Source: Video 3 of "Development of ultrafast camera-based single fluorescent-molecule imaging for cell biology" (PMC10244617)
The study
The authors build a very fast intensified CMOS camera system for imaging single fluorescent molecules, and test it by tracking lipids and receptors in the plasma membrane (PM) of live human epithelial T24 cells at 37°C.

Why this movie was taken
It is part of the camera test in the apical (upper) PM. The molecule is the phospholipid DOPE tagged with the dye Cy3; bright spots are fluorescence signal. Left panel: intact apical PM. Right panel: actin-depleted, blebbed PM. Oblique-angle laser illumination. Coloured lines are the tracked path of one molecule; the line colour is assigned by analysis software, which looks for brief increases in local diffusion. Recorded at 10 kHz (every 0.1 ms), for 75 ms (left) and 30 ms (right), replayed 167× slower than real time. The file opens with black panels carrying labels. No clock is seen in the frames checked, and what the right panel shows after its 30 ms is not stated. Scale bars 500 nm.

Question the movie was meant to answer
How does a single lipid molecule move in each of the two membranes, and do its paths differ?

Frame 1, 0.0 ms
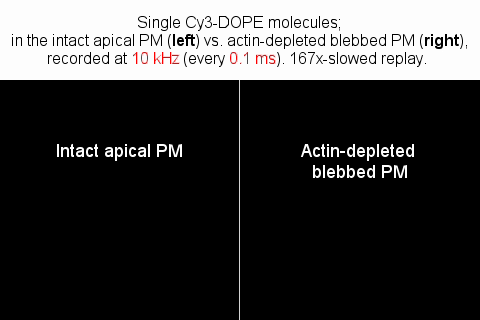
The system is the apical plasma membrane of a live human epithelial T24 cell, a fluid lipid bilayer backed on its cytoplasmic face by a mesh of actin filaments. The probe, Cy3-DOPE, is an unsaturated phospholipid that thermal collisions push sideways through its leaflet, with no motor or energy supply directing it. In a simple two-dimensional fluid, its path should be an unrestricted random walk.

Earlier single-molecule work suggests that the intact membrane is not so simple. Transmembrane proteins anchored along the actin mesh are thought to act as rows of pickets that obstruct even lipids of the outer leaflet, where Cy3-DOPE probably sits. A lipid would then diffuse quickly within a compartment roughly 100 nm across for milliseconds, and occasionally hop to the next. Slower recording would blur this into apparently slow diffusion, so sampling every 0.1 ms matters.

The blebbed membrane tests the idea: with its actin support depleted, confinement should weaken and the lipid should spread more freely. Other changes caused by blebbing, such as altered membrane tension or protein content, could also contribute.

No lipid is visible yet; both membranes are represented only by labelled blank panels, so nothing can be said about motion.

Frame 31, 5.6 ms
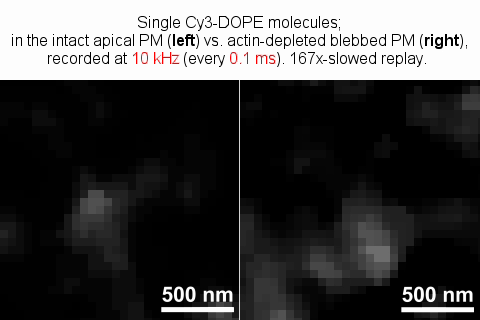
In both membranes the probe has now come into view because the recording starts here, not because a lipid has just arrived. The time label of 5.6 ms is therefore the zero of the recording, and each later movie frame adds two exposures, or 0.2 ms. A candidate Cy3-DOPE molecule appears as the brightest patch in the intact membrane and another in the blebbed one, and each is presumably diffusing in the bilayer. Neither has a drawn path yet, so nothing here shows confinement or free spread.

Each patch is a few hundred nanometres across, far larger than a lipid or the proposed compartment of about 100 nm, because it is diffraction-blurred light. In actin-depleted blebs of another cell type, Cy3-DOPE diffuses at about 6 µm²/s (PMC4265843), which would move it roughly 50 nm in 0.1 ms. Recent estimates inside compartments of intact membrane are lower, 0.7–0.9 µm²/s with gold-tagged lipid (PMC12597221), or about 20 nm. Either is small beside the patch, so the ragged, elongated outline in the blebbed membrane probably reflects scarce photons rather than directed or stretched motion. Confinement has to be read from how the patch centre moves over many exposures.

The weaker patches nearby could be other probes, out-of-focus fluorescence or noise. The brighter surroundings in the blebbed membrane are not evidence of faster diffusion.

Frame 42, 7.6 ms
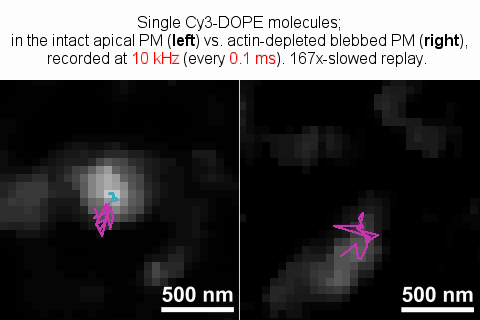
In the intact membrane, the lipid repeatedly retraces a small patch and then shifts to an adjacent one. For the first 1.6 ms of the recording its path crosses itself within about 130 by 220 nm. Between 6.9 and 7.0 ms the software starts a new segment, meaning it detected a brief rise in local diffusion, and the lipid then lingers beside the first patch, with the segment centres roughly 170 nm apart. This fits a hop through a gap in the actin-anchored pickets, perhaps opened by a thermal fluctuation, but one short visit cannot exclude chance in a random walk.

In the blebbed membrane, the lipid has spread over about 300 nm each way without a detected transition, as expected if fewer barriers stand in its way. Its longest stroke, over 200 nm, far exceeds the expected step, so scarce photons, or linking to light from neighbouring probes that still crowd this field, probably exaggerate it; similar errors could widen the intact patch. The early difference is suggestive, not conclusive.

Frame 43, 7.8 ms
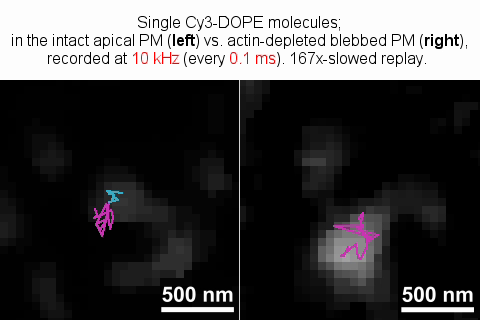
In the intact membrane, the lipid remains in the region it reached after the detected transition. Two more exposures take its path sideways and partly back over itself, widening the newer segment to roughly 110 by 90 nm, without re-entering most of the first patch. That size suits one compartment of the proposed actin-anchored mesh, but less than a millisecond of residence is still too short to separate confinement from chance.

In the blebbed membrane, the lipid doubles back within ground it has already covered. An unconfined random walker also does this, so the reversal does not imply a barrier.

The intact-membrane probe dims sharply while the blebbed one brightens, yet both tracks continue. Cy3 has therefore probably not bleached; scarce photons, or brief dark-state visits by the dye, could explain the swings. The dim exposure is located less precisely, so some of the newest sideways stroke may be position error.

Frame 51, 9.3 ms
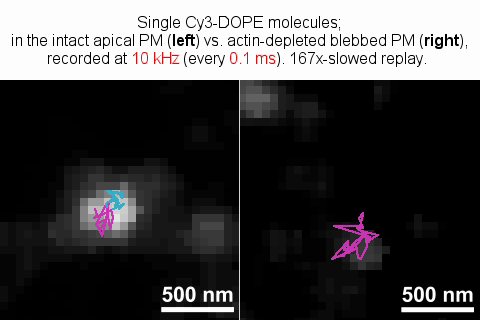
In the intact membrane, the lipid is still held in the region it reached after the transition, now for about 2.4 ms. Some fifteen more exposures enlarge that segment only to about 130 by 140 nm, mostly by a short excursion along the side of the first patch, with no new transition detected. At the roughly 6 µm²/s reported for this lipid in actin-depleted blebs (PMC4265843), free diffusion would typically cover about 250 nm each way in that time. At the 0.7–0.9 µm²/s reported inside intact-membrane compartments (PMC12597221), however, even an unconfined lipid would cover only about 100 nm, before position error is added. The repeated turning back therefore shows that motion is slower or more confined than in a bare bilayer, but not yet which.

In the blebbed membrane, the lipid moves back and forth along one side of its path and pushes that edge out by about 70 nm, reaching roughly 320 nm each way. No transition is detected. This fits free diffusion, in which backtracking is common.

The intact-membrane probe has brightened again, confirming that its earlier dimming was not bleaching. Its blurred light covers both segments, so only the fitted path separates them.

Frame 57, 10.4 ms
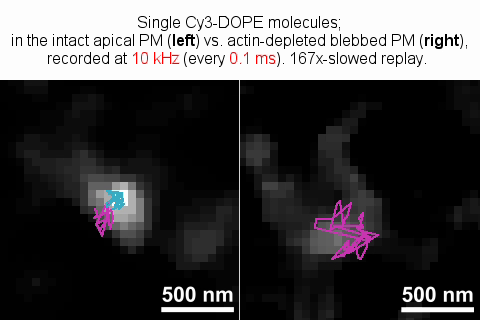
In the intact membrane, the lipid turns back inside the same region for another 1.2 ms, filling in the newer segment without enlarging it beyond about 140 nm each way. It has now stayed there for about 3.6 ms. A lipid diffusing as fast as in actin-depleted blebs would cover roughly 300 nm, but an unconfined one diffusing at under 1 µm²/s would cover little more than what is seen here. A compartment walled by actin-anchored pickets is plausible, and slow local diffusion would still look much the same.

In the blebbed membrane, the lipid extends into new ground on two sides, widening its path to about 440 by 400 nm, still with no detected transition. This fits weaker confinement without actin support. However, the expansion begins with a stroke of over 300 nm while the probe is barely visible, so position error or linking to noise or a neighbouring probe may account for that leap. The later excursions, made partly while the signal is brighter, are more modest and loop back toward older ground, as a random walker would.

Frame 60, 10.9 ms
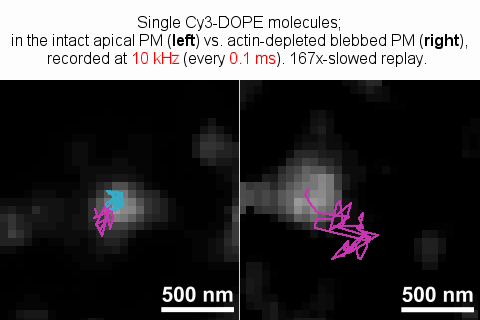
In the blebbed membrane, the lipid breaks into new territory. Its path first stays within old ground, then a stroke of about 200 nm and a further turn carry it beyond its former edge, widening the track to roughly 500 nm each way. Still no transition is detected, as expected if barriers are sparse without actin support. Unlike the earlier leap, this one has support: the diffraction-blurred patch moves with the track and brightens, so the new position is probably real. The strokes nonetheless exceed typical diffusion for the time, and the patch's lopsided shape leaves room for position error or a neighbouring probe.

In the intact membrane, the lipid keeps revisiting its second region, now for about 4 ms, without enlarging it or crossing into a third. The contrast between the membranes continues, but it rests on one molecule in each and does not separate confinement by actin-anchored pickets from slower local diffusion.

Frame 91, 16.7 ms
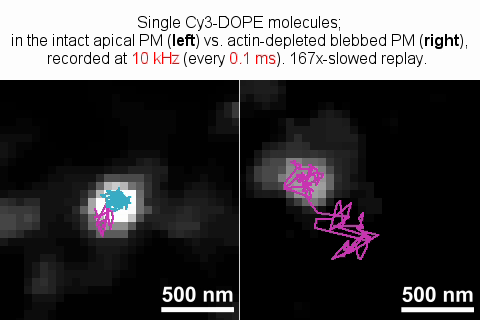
In the intact membrane, the lipid is still in the region it reached after the hop, now for more than 10 ms, with no new transition. Small excursions have widened that segment to about 210 by 170 nm, partly perhaps from position error while the probe was faint. At the rate reported for actin-depleted blebs, free diffusion would cover about 500 nm each way, so this lipid is clearly slowed. The size alone does not show walls, because unconfined diffusion at about 0.8 µm²/s would also cover roughly 200 nm. Actin-anchored pickets and slow local diffusion both remain possible.

In the blebbed membrane, the lipid does not return across its bridge to older ground. It loops for about 6 ms within a new area roughly 280 nm across, stretching the whole path to about 650–680 nm each way. With no transition detected, this clustering is probably chance in a random walk, but a residual obstacle is possible. Its strokes are mostly shorter than before and the light patch stays near the track, strengthening the suspicion that position error or mislinking inflated the early leaps. The contrast between membranes therefore persists, less sharply than those leaps implied.

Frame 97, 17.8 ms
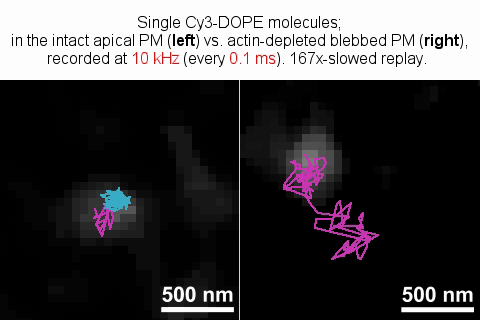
In the blebbed membrane, the lipid probes just past the edge of the newer area and turns back, adding a loop and then a short stroke that reach only about 40 nm beyond its former limit. The area is now roughly 290 by 310 nm and the whole path about 730 nm long. The loop begins while the probe is nearly dark, but the light patch then reappears over the new ground and stays there, so the modest outward shift is probably real. The lipid has still not recrossed its bridge after about 7 ms, and no transition is detected; a free random walk can linger this way, though a weak residual obstacle is not excluded.

In the intact membrane, the lipid's region has not grown after more than 10 ms, consistent with the same picket-bounded compartment. Its path is now so densely overdrawn that individual steps cannot be followed. The probe fades over this millisecond; earlier dimming recovered, so bleaching cannot yet be inferred.

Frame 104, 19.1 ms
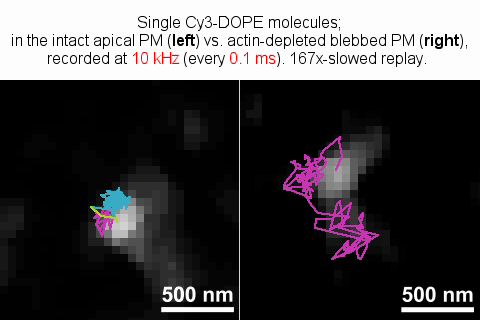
In the intact membrane, the lipid has probably left its compartment. After almost 13 ms in its second region, it edges toward the first patch, then strays sideways along it. Between 18.7 and 18.9 ms the software detects a second transition and starts a new segment, which crosses ground the lipid explored at the start. A long stay followed by a quick exit is what hop diffusion through actin-anchored pickets predicts; simple slow diffusion explains it less naturally but is not excluded by one exit. The probe was faint during the sideways stroke, so that step is uncertain, but its light then brightens beside the first patch, supporting a real shift. Whether the lipid has re-entered its first compartment or is crossing into a third is too early to say.

In the blebbed membrane, the lipid swings about 120 nm past its former limit and turns back, stretching the whole path to about 850 nm without a transition. The outermost point falls in a nearly dark exposure, but the returning light lies outside the older loops, so the lipid has probably moved on, as sparse barriers would allow.

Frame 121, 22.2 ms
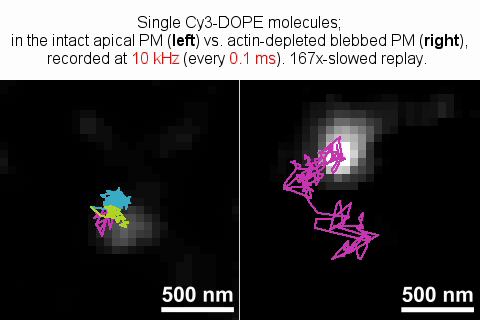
In the intact membrane, the lipid has settled into yet another small region, where it has stayed for about 3.4 ms without a new transition. Apart from its entry stroke, the segment fills only about 170 by 150 nm. It grazes both earlier regions but extends mostly into ground neither covered, so a third, adjoining compartment is more likely than a return to the first. Settling after a quick exit fits a hop followed by renewed trapping behind actin-anchored pickets. The overlap could reflect position error while the probe was faint, or slightly shifting boundaries. The returning light sits over the newest edge, supporting a real shift.

In the blebbed membrane, the lipid turns back from its outermost point, rejoins the edge of its older loops and wanders out again, without extending its 850 nm path. These loops span roughly 190 by 250 nm, so over this short interval the two molecules differ only modestly; the contrast lies mainly in total spread. Backtracking across this ground reveals no obvious barrier.

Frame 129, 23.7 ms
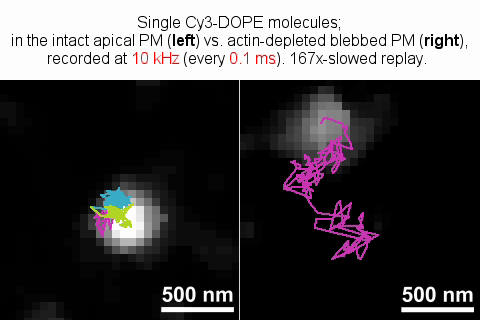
In the blebbed membrane, the lipid moves on into untouched membrane. After a last pass along the edge of its older loops, it wanders outward and then turns sideways, extending the whole path by about 130 nm to nearly 1 µm, with no detected transition. The blurred light shifts with the track and stays visible throughout, and the strokes are modest, so this advance is better supported than the early leaps. About 250 nm of net movement in 1.6 ms is reasonable for free diffusion at several µm²/s, and needs no directed force.

In the intact membrane, the lipid remains in its third region, now for just over 5 ms, adding mainly a small excursion along the border of the second region. The segment, apart from its entry stroke, measures about 200 by 160 nm. The excursion came while the probe was faint, so position error may contribute, but the probe then brightens strongly over the newer ground, away from the first patch. That favours a continued stay in this third region and rules out bleaching.

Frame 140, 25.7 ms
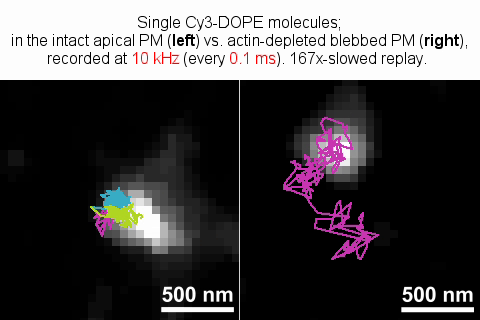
In the intact membrane, the lipid has pressed the outer edge of its third region about 60 nm further from the two older ones, without a detected transition. After more than 7 ms there, the segment, apart from its entry stroke, measures about 270 by 170 nm. The probe nearly vanished before the excursion, and its light then returned dim and ragged, so position error may have widened the region. The later bright light still lies on the outer side, supporting some real shift. The lipid could be exploring a larger picket-bounded compartment than first appeared, or beginning an exit. Its light is stretched beyond the path, so a neighbouring probe could also be biasing the fit.

In the blebbed membrane, the lipid turns back from its farthest advance and loops over the ground beside its older path, leaving the total spread near 1 µm. Its light follows the track. Two milliseconds of local wandering over roughly 200–300 nm fits free diffusion and needs no barrier.

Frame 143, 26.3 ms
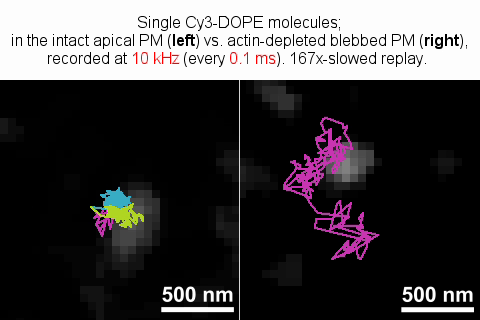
In the intact membrane, the lipid does not follow its outward push with an exit. It turns back along the outer edge of its third region, which gains only about 10 nm and shows no detected transition after some 8 ms. This fits a molecule exploring one picket-bounded compartment better than an exit already under way, though slow local diffusion would look similar.

The probe's light becomes compact before fading, which weakens the earlier suggestion of a neighbouring probe. The light lies to the same side of the path in both membranes, so a small overlay offset may also contribute to the mismatch.

In the blebbed membrane, the lipid wanders over ground it has already covered, leaving its total spread near 1 µm. Its light shifts by roughly 100 nm, about what free diffusion would give in 0.6 ms. Both probes are now dim but still visible, so neither has bleached.

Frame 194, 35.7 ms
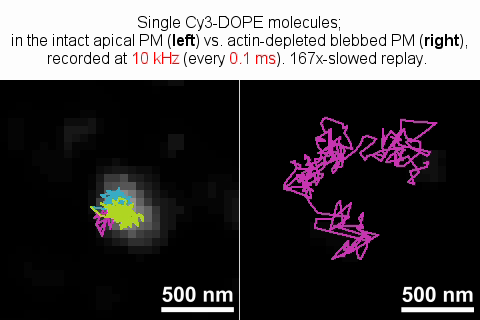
In the blebbed membrane, the lipid leaves its older ground and wanders through a new area about 450–540 nm across, widening its whole path to just over 1 µm each way, still with no detected transition. Some 500 nm of net movement over roughly 7.5 ms is reasonable for free diffusion. The probe becomes faint from about 29 ms, just as its path makes its furthest strokes of 200 nm or more, so those strokes are probably inflated by position error; the weak light still accompanies the shift. Track and light freeze at 33.3 ms, exactly 30 ms after imaging began, so this recording has ended; the lipid has neither stopped nor been seen to bleach.

Over those same 30 ms the intact-membrane lipid covered only about 360 by 330 nm. It is still in its third segment after about 18 ms, within about 260 by 220 nm. Free diffusion as fast as in actin-depleted blebs (PMC4265843) would give about 700 nm, but unconfined diffusion at 0.6–0.8 µm²/s would give about 260–290 nm, so this stay shows slowing rather than proving a wall. The path now loops into the second region, and at 29.4 ms its light lay there too. A brief undetected return, shifting pickets or position error could explain this, so the boundary between those two regions is uncertain.

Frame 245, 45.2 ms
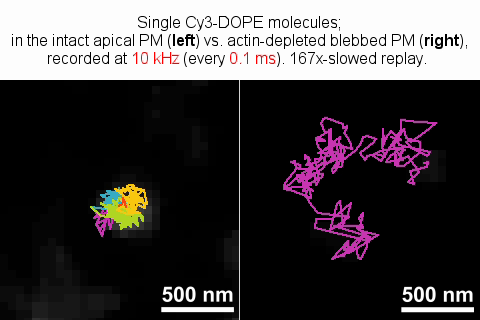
In the intact membrane, the lipid leaves its third region and settles again. After about 19 ms there, the software detects a third transition at about 36.5 ms. The lipid then first loops along the border, spreads into mostly new ground and stays for nearly 9 ms within some 220 by 200 nm. The light at 37.4 and 38.9 ms lies toward the new side, supporting a real shift. Another long stay, transition and local stay fit hop diffusion among picket-bounded compartments, with waits that vary as expected for chance escapes.

A fourth transition follows at about 44.6 ms. Its few steps lie where the earlier regions meet. The probe is clearly visible at the switch and dims only at 45.2 ms, but its broad light covers all of these regions, so it cannot show which one the lipid entered; a return to older ground is possible. In about 43 ms of recording the lipid has covered only about 390 by 350 nm, against the blebbed lipid's roughly 1 µm in 30 ms. The blebbed track stays unchanged, as its recording has ended.

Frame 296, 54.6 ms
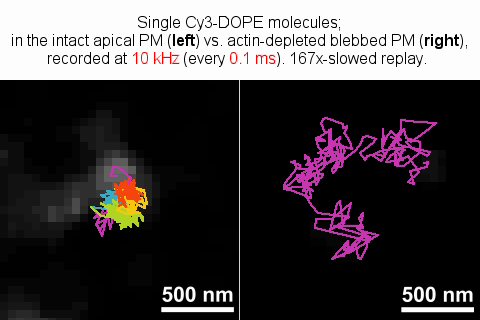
In the intact membrane, the lipid stays local for about another 10 ms, then breaks out into untouched membrane. Its fifth segment fills in steadily but stops at about 200 by 190 nm. That is far less than the 500 nm expected from diffusion as fast as in actin-depleted blebs, yet close to what unconfined diffusion below 1 µm²/s would give. It lies largely over the fourth region, with some overlap onto the second and a little new ground, so the fourth detected transition is weak evidence for a hop into a separate compartment. Position error while the probe was faint from about 48 ms, and almost dark near 52 ms, or shifting pickets, could blur the boundary.

At about 54.1 ms the software detects a fifth transition. The lipid moves about 80 nm past its former edge, away from the first patch, and the blurred light covers the new path, supporting a real exit. Only a few steps follow, so renewed trapping is unproven, and a second patch of light nearby could bias the fit. The lipid's total range is now only about 390 by 480 nm after 53 ms of recording. The blebbed track is unchanged.

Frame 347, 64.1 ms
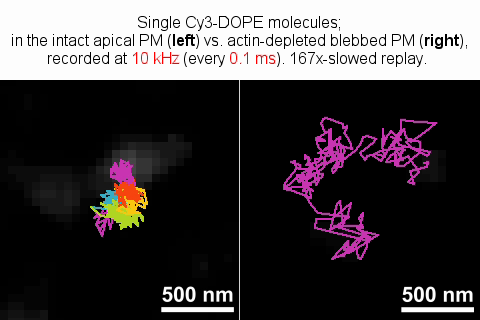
In the intact membrane, the lipid becomes local again after its exit, answering the doubt left at 54.6 ms. It entered this sixth segment in a few steps, then spent about 10 ms filling only some 170 by 170 nm, with no new transition detected. Diffusion as fast as in actin-depleted blebs would carry it about 500 nm, and unconfined diffusion at 0.6–0.8 µm²/s about 200 nm. Unlike the fifth segment, this one barely overlaps older ground, so a hop into a separate picket-bounded compartment is better supported here.

The outer edge advances by only about 50 nm, mostly after 60 ms. That could be gradual exploration of the compartment, or position error in dim exposures. The brightest light, at 55.7 and 56.7 ms, lies over the new region, and later bright exposures stay there. The stray patches nearby change place between exposures, so a fixed neighbour is unlikely to create this segment.

After about 63 ms of recording the lipid has covered only about 390 by 530 nm, still less than the blebbed lipid's roughly 1 µm in half the time. The blebbed track is unchanged.

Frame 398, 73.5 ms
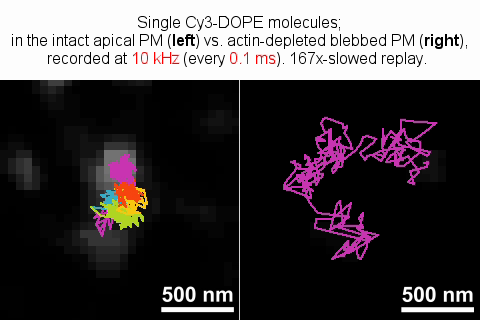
In the intact membrane, the lipid stays in its sixth region and shows no further hop. It has now been there for about 21 ms, the longest stay so far, yet fills only some 190 by 215 nm. This is the first stay long enough to test slow diffusion: an unconfined lipid at 0.6–0.8 µm²/s would typically cover about 270–310 nm each way and would seldom keep to so small an area. That moderately favours a real boundary, though a long stay noticed afterwards is partly chance. A wait like this, after others of about 9–19 ms, fits chance escapes from picket-bounded compartments.

The main growth is a 35 nm outward push, between 67.2 and 68.9 ms, after which that edge holds. Compact, bright light lay on that outer side at 68.9 ms, so the lipid probably explored a corner of the same compartment. The strong brightening at 65.6 ms shows that the dye has not bleached. The separate patch now beyond the first region does not draw the track toward it, so it is probably another probe or noise.

The intact lipid's total range is still only about 390 by 560 nm. The blebbed track is unchanged.

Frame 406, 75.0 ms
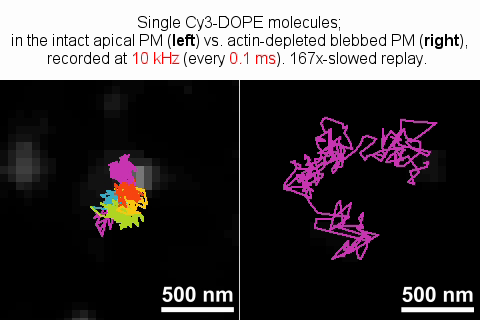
In the intact membrane, the lipid ends its 75 ms recording still in its sixth region. It has now been there for almost 23 ms without enlarging the segment or triggering a transition, so this last wait is only a minimum. At 74.1 ms and again at 74.8–75.0 ms, light gathers beside the segment, but the track does not follow. Position error, an overlay offset or a neighbouring probe could explain this, so it does not show an escape.

Across the recording, the lipid made five detected transitions and covered only about 390 by 560 nm. Its first stay was cut short by the start of the recording; the four complete stays lasted about 9–19 ms. The blebbed lipid spread over about 1 µm in 30 ms with no detected transition, and its track is unchanged. The paths do differ, as expected if actin-anchored pickets confine lipids that hop between compartments. The intact lipid's total spread alone would also fit unrestricted diffusion at about 0.6 µm²/s, so the case for hops rests on the long local stays, above all the last. With one molecule each, and an uncertain fourth hop, this illustrates the model rather than proves it.

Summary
The system is the plasma membrane of a T24 cell, in which thermal collisions move the phospholipid Cy3-DOPE sideways. In earlier work, transmembrane proteins anchored to the actin mesh are proposed to act as pickets: a lipid diffuses within a compartment and occasionally hops to the next. Imaging starts at the 5.6 ms label, and durations here are counted from that start.

In the intact membrane, the lipid was tracked within small patches. The software detected transitions at about 7, 19, 36.5, 44.6 and 54 ms. The first stay was cut short by the start of the recording, the four complete stays lasted roughly 9–19 ms, and the last was still running after almost 23 ms, with each later patch about 170–270 nm across. By the end the lipid had covered only about 390 by 560 nm.

In the blebbed membrane, the lipid moved into new ground at about 11, 23 and 28–33 ms, spreading over about 1 µm with no detected transition. Its track then froze, exactly 30 ms after imaging began, because the recording had ended. Both probes dimmed repeatedly, and the blebbed one was faint over its last few milliseconds, making some steps unreliable.

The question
The movie answers partly. The paths of these two molecules clearly differ. Over the same first 30 ms the intact-membrane lipid covered about 360 by 330 nm and the blebbed one about 1,050 by 980 nm. That blebbed spread is what free diffusion at about 6 µm²/s gives, close to the 6.2 µm²/s measured for Cy3-DOPE in blebs of another cell type (PMC4265843). The intact spread corresponds to roughly a tenth of that rate. The frames at 22.2 and 75.0 ms best show local stays followed by moves to adjoining ground.

This fits hop diffusion with actin and nearly free diffusion without it; waits of about 10 ms also match another study of intact membrane (8–10 ms, compartments 100–110 nm; PMC12597221). However, slow unrestricted diffusion at about 0.6 µm²/s would produce a similar total spread and most of the patch sizes. Only the last long stay is clearly smaller than such a walk would usually be. There is one molecule per membrane. At the intact lipid's rate, only about two transitions would be expected in 30 ms, so seeing none is weak evidence. Blebbing may also change more than actin.

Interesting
1. *Neighbouring segments overlap, and the fifth lies largely over the fourth.* Pickets may shift within milliseconds, or position error and false transitions may blur the borders. Low confidence. Test: run the same detector on simulated walks, both confined and slow but unrestricted, with matched photon counts, then track lipids while stabilising actin.

2. *The blebbed lipid loops in local clusters joined by sparse stretches (22.2 and 35.7 ms).* This is probably chance, but residual actin or protein obstacles could slow it. Low confidence. Test: compare many tracks with simulated free walks, image remaining actin, and repeat in protein-free bilayers.

3. *The intact lipid's stays vary, from about 9 to more than 22 ms, and the last leaves it in ground the earlier segments barely touched.* Random escape would explain this, but compartments might differ in size or picket density. Moderate confidence in the variation, low in its cause. Test: measure stay times for many lipids and check whether different molecules at the same site wait similarly long.

